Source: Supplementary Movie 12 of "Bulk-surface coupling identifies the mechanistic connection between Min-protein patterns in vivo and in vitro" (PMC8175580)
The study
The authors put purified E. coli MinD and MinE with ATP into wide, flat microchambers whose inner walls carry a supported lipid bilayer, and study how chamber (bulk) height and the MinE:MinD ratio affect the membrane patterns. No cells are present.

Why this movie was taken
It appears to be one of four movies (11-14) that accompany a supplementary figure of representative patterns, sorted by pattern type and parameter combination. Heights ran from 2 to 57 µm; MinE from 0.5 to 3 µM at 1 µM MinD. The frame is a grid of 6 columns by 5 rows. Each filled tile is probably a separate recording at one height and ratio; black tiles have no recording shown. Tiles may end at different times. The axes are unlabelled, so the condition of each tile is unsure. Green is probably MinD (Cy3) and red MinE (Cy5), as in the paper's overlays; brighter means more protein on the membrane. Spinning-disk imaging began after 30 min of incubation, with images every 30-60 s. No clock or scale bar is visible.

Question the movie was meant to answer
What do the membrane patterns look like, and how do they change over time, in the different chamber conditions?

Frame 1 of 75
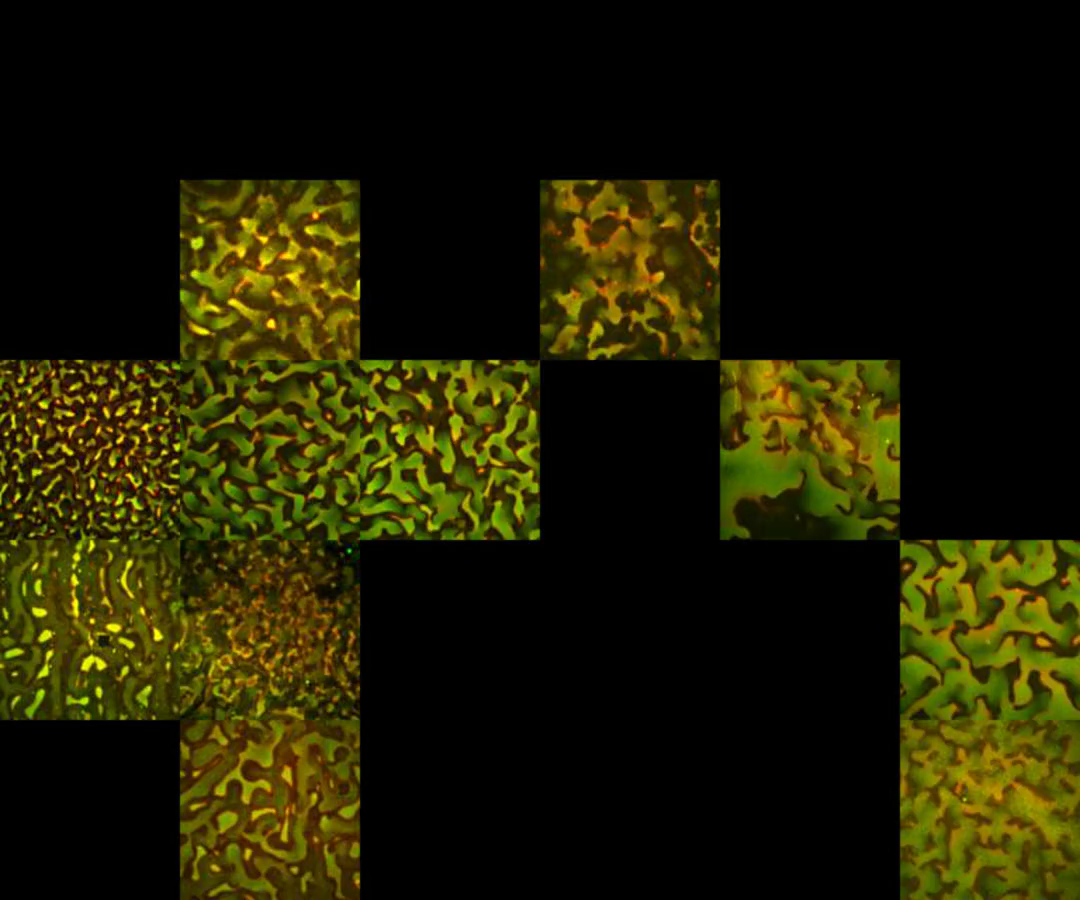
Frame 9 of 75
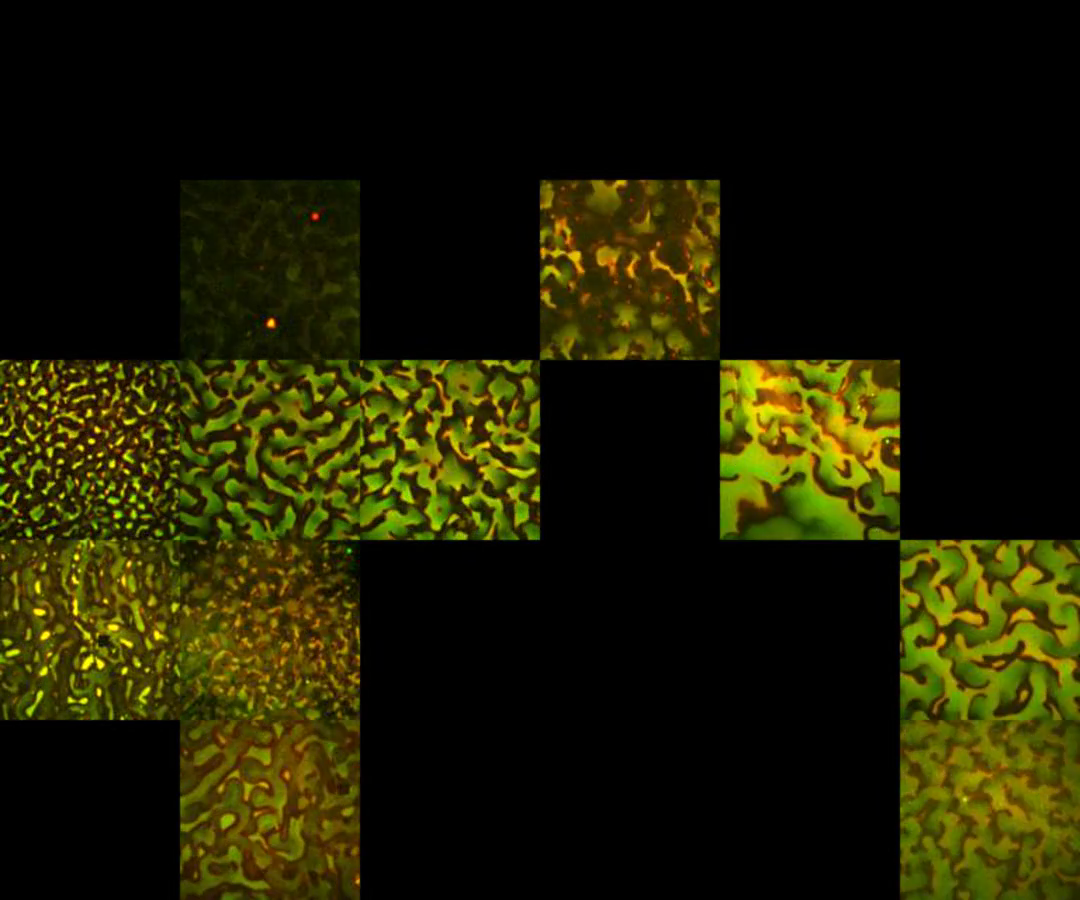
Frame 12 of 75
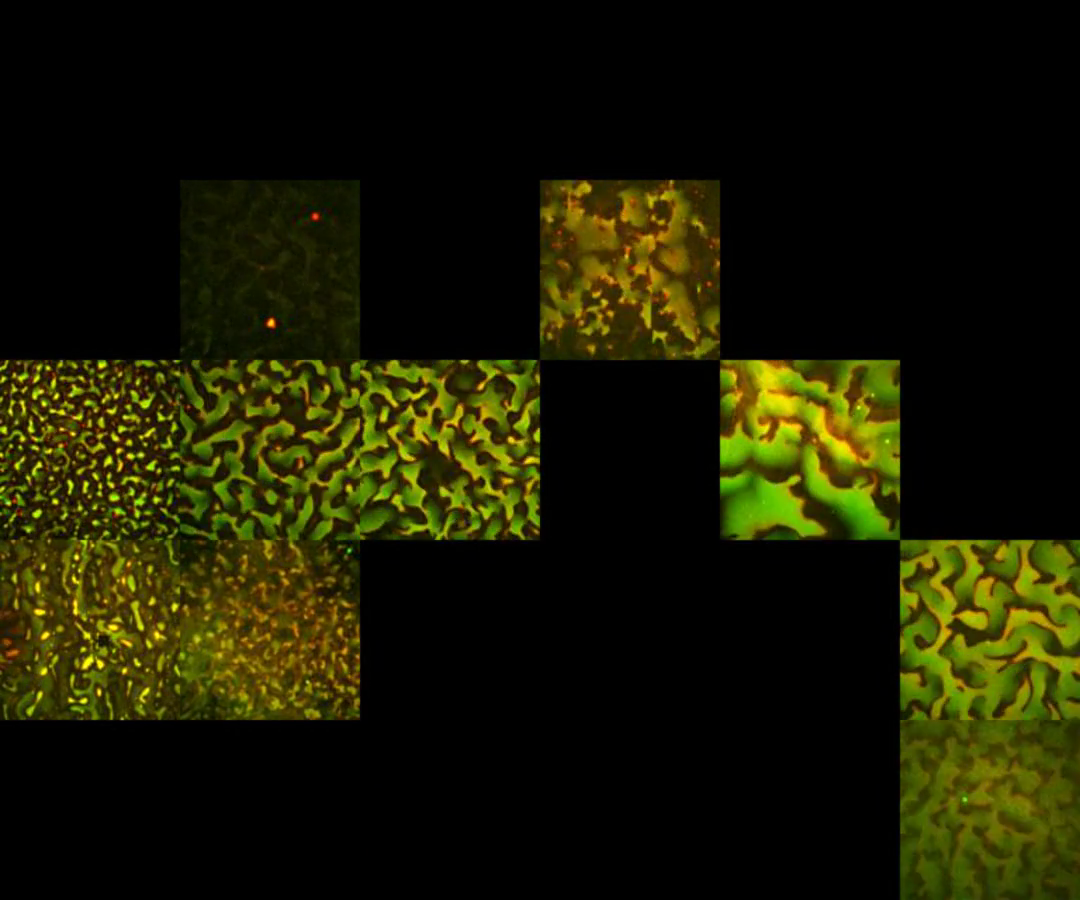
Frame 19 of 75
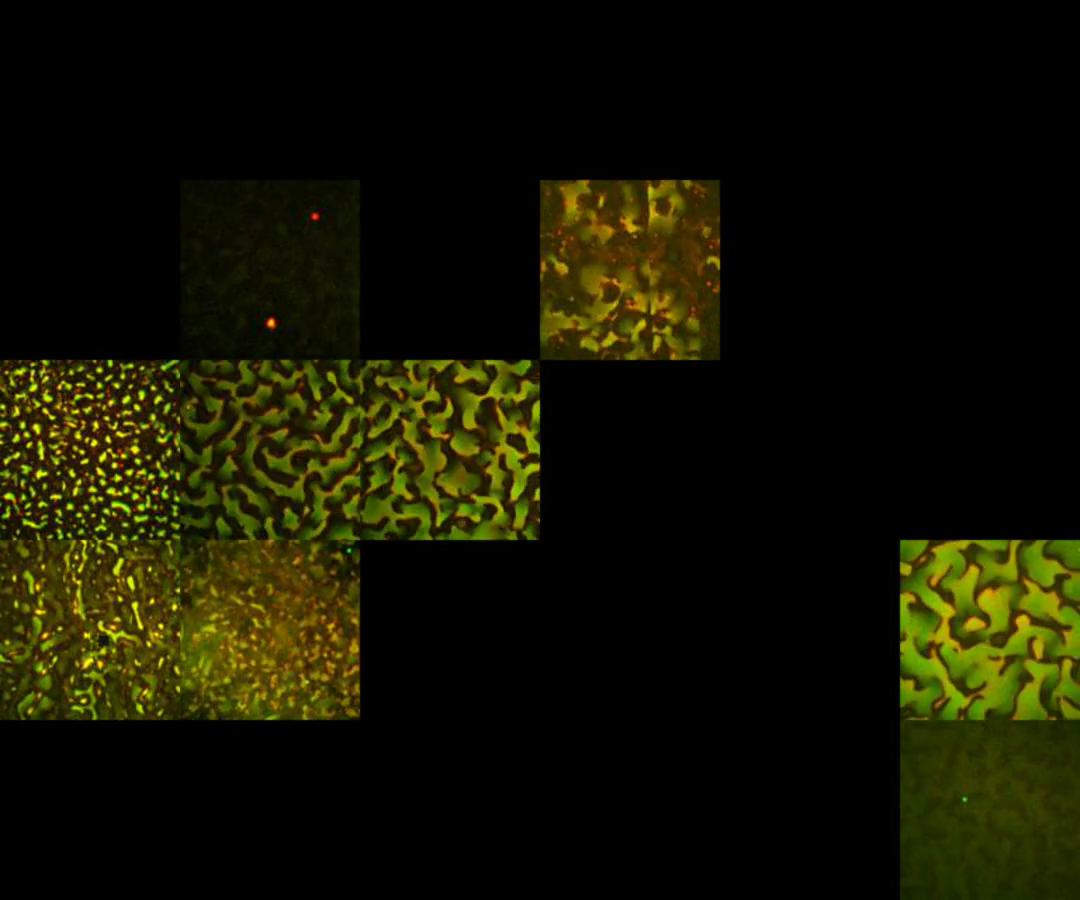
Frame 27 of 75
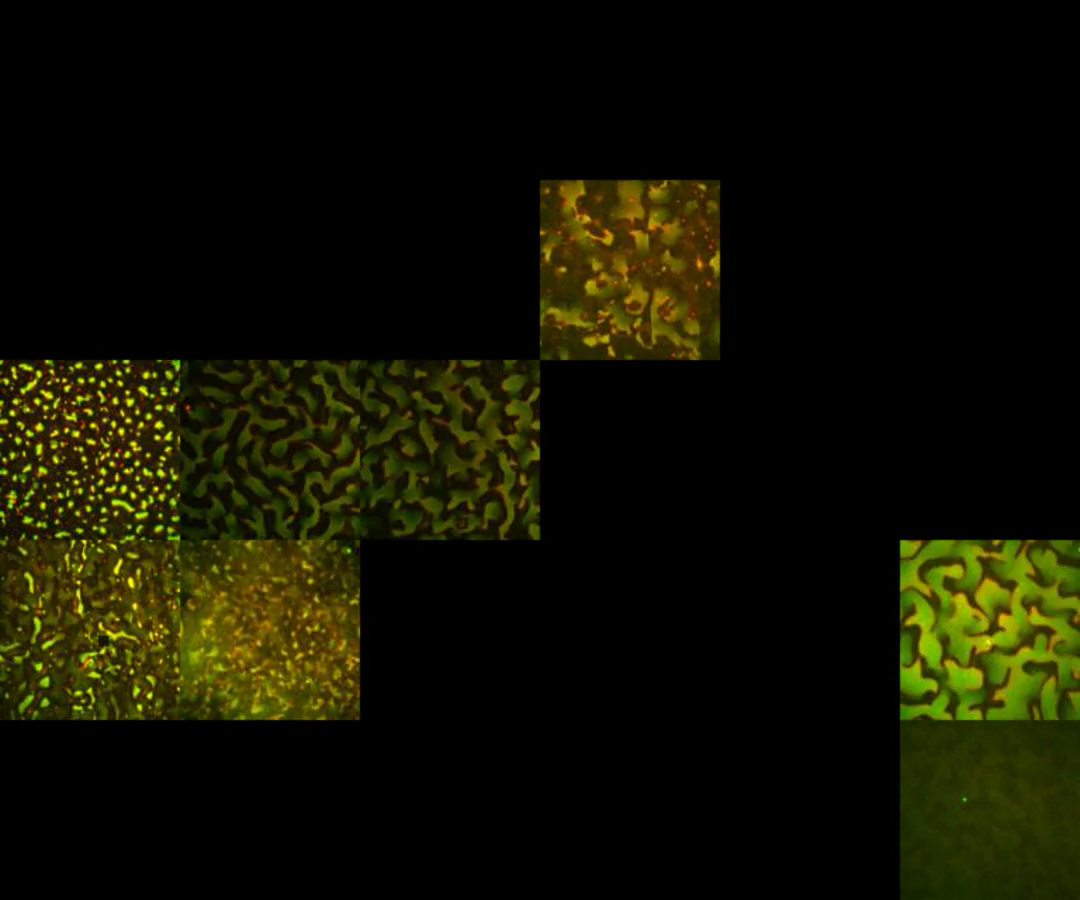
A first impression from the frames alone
Moving fine MinD strands break into compact spots and then stop moving. Frames: MinD strands shift between images at first, fragment by about frames 19-27, and the resulting spots then hold position to the end. Neighbouring chambers keep cycling, so this is a late change from a dynamic to a near-stationary pattern at presumably fixed starting composition, not only a difference between conditions. Known: Min proteins can form quasi-stationary patterns in vitro. Inference: a slow parameter (active MinE, ATP/ADP, membrane state) drifts across a boundary between moving and stationary states. Local jamming into poorly exchanging clusters is an alternative.

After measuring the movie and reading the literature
Min protein oscillation slows, then freezes into spots
In one recording of a very thin (2 µm) chamber, a bacterial protein pattern that was flipping back and forth on a membrane slowed and then froze into rounded spots, while the only other recording of the same nominal condition kept oscillating, so the cause is unknown.

First, what is missing. No test here shows whether the final spots exchange protein or what made them stop, and the one replicate does not stop. Freezing was seen in 1 of 45 tile recordings, in five movies.

MinD and MinE, the proteins that tell E. coli where its middle is, are expected in very thin chambers to slosh sideways between neighbouring membrane patches. The tile is the 2 µm chamber with equal MinD and MinE. At first it does just that: the pattern is opposite to itself after about four frames and back after eight. What the first reader called moving strands is an oscillation in place.

It then slows. The half period grows from 4 to 8 frames by frame 13, and from frame 19 the pattern never reverses. Image-to-image correlation rises from 0.59 to at least 0.99 by about frame 23 in both proteins. Patches round up, median aspect ratio 1.94 to 1.31, though this partly reverses to 1.45 and the spot count ends where it began, 118 to 150 to 119. Spacing stays at 21-22.6 µm, contrast is kept, and after relaxing until about frame 35, 93% of spots hold to frame 62. Drift, focus, saturation and copied frames do not explain it.

Slowing without stopping occurs in 4 of 10 neighbours in this movie; the 57 µm, E:D 0.75 chamber does not slow over 56 frames. The 2 µm chamber with less MinE is slow from its first frame, but still rearranges. A slow drift towards a stationary regime therefore fits, but the drifting quantity is a guess, since brightness is normalised.

Against it, the other recording of this condition keeps a steady half period of 8 frames. Trapping into clusters is nearly as likely: spots become very steady, gain green, and large immobile green bodies appear in a corner. A weak memory of early positions also exceeds chance.

The paper calls the condition standing wave chaos and gives it one long period. I found no mention of arrest or slowing, but did not open Supplementary Fig. 11. The nearest paper I opened, PMC8155659, already shows dynamic and stationary Min patterns switching in one chamber, and mutant-MinD standing waves becoming stationary at lower MinE. What is left as new is one thin-chamber case, with slowing before the stop. FRAP and repeats would decide what it means.

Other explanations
1. Trapping into poorly exchanging clusters (about 0.35). For: after arrest 115 measured spots vary 2% about trend against 46% at the same sites before; spots gain green (median ratio 1.42) while dark-area red falls; large immobile green bodies appear in the upper-right corner from about frames 31-35. Against: slowing precedes arrest, wavelength unchanged, red-green correlation 0.95. FRAP was not available, so this is open.
2. Illumination or dye damage (about 0.12). Neighbours at 6 and 8 µm oscillate for all 62 frames, but their light dose is unknown; no unilluminated area can be examined.
3. Shorter frame interval late, or repeated frames (below 0.03): no reversal from frame 19 over 43 frames, and frames differ.
4. Focus, drift, saturation (below 0.02): checks.
5. Pinning on fixed features (remaining few per cent as main cause): red-excess map against frozen pattern 0.05, inside the shift null (max 0.10). Early mean (0.11, null max 0.06) and early temporal SD (0.07, null max 0.05) do exceed the null, so a weak memory or minor pinning is present.

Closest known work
Nearest: PMC8155659 (Kretschmer 2021; opened). Wild-type MinD with MinE-His on open membranes gives travelling waves or stationary labyrinths and spots that "could also coexist or switch"; mutant MinD Ins3 gives standing waves that coexist and interconvert with stationary patterns and become stationary when MinE-His is lowered. Same: dynamic-to-stationary switching. Left as new: a closed 2 µm chamber, wild-type MinD standing waves (tag position not stated in the passages read), and slowing before the arrest, all in one recording.
PMC6803595 (review; opened): summarises Glock 2019, stationary spots, mesh and labyrinths that exchange by FRAP, with two patterns sometimes separated in time. Glock 2019 itself was not found in the open set.
PMC9177070 (opened): model with stationary inhomogeneous states at low MinE where wave speed is zero; droplets.
PMC5217063 (opened): confined chambers; searched passages show no such arrest.
PMC8175580: source (opened).

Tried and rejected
Stage drift, channel shift, focus, saturation and copied frames as causes. Strong pinning to red specks: no, though a weak memory of early positions remains. Arrest front spreading from an edge: map nearly uniform. Late green gain as trigger: follows arrest. First crop viewed was the wrong grid row. Times in minutes: interval per tile unknown (30-60 s in Methods). Second arrest in other movies: none; some tiles have high image-to-image but low 15-frame correlation. My earlier wording that most neighbours slow was too broad: it is 4 of 10 by dip lag. An infinite-period transition was dropped: two cycles cannot show it.

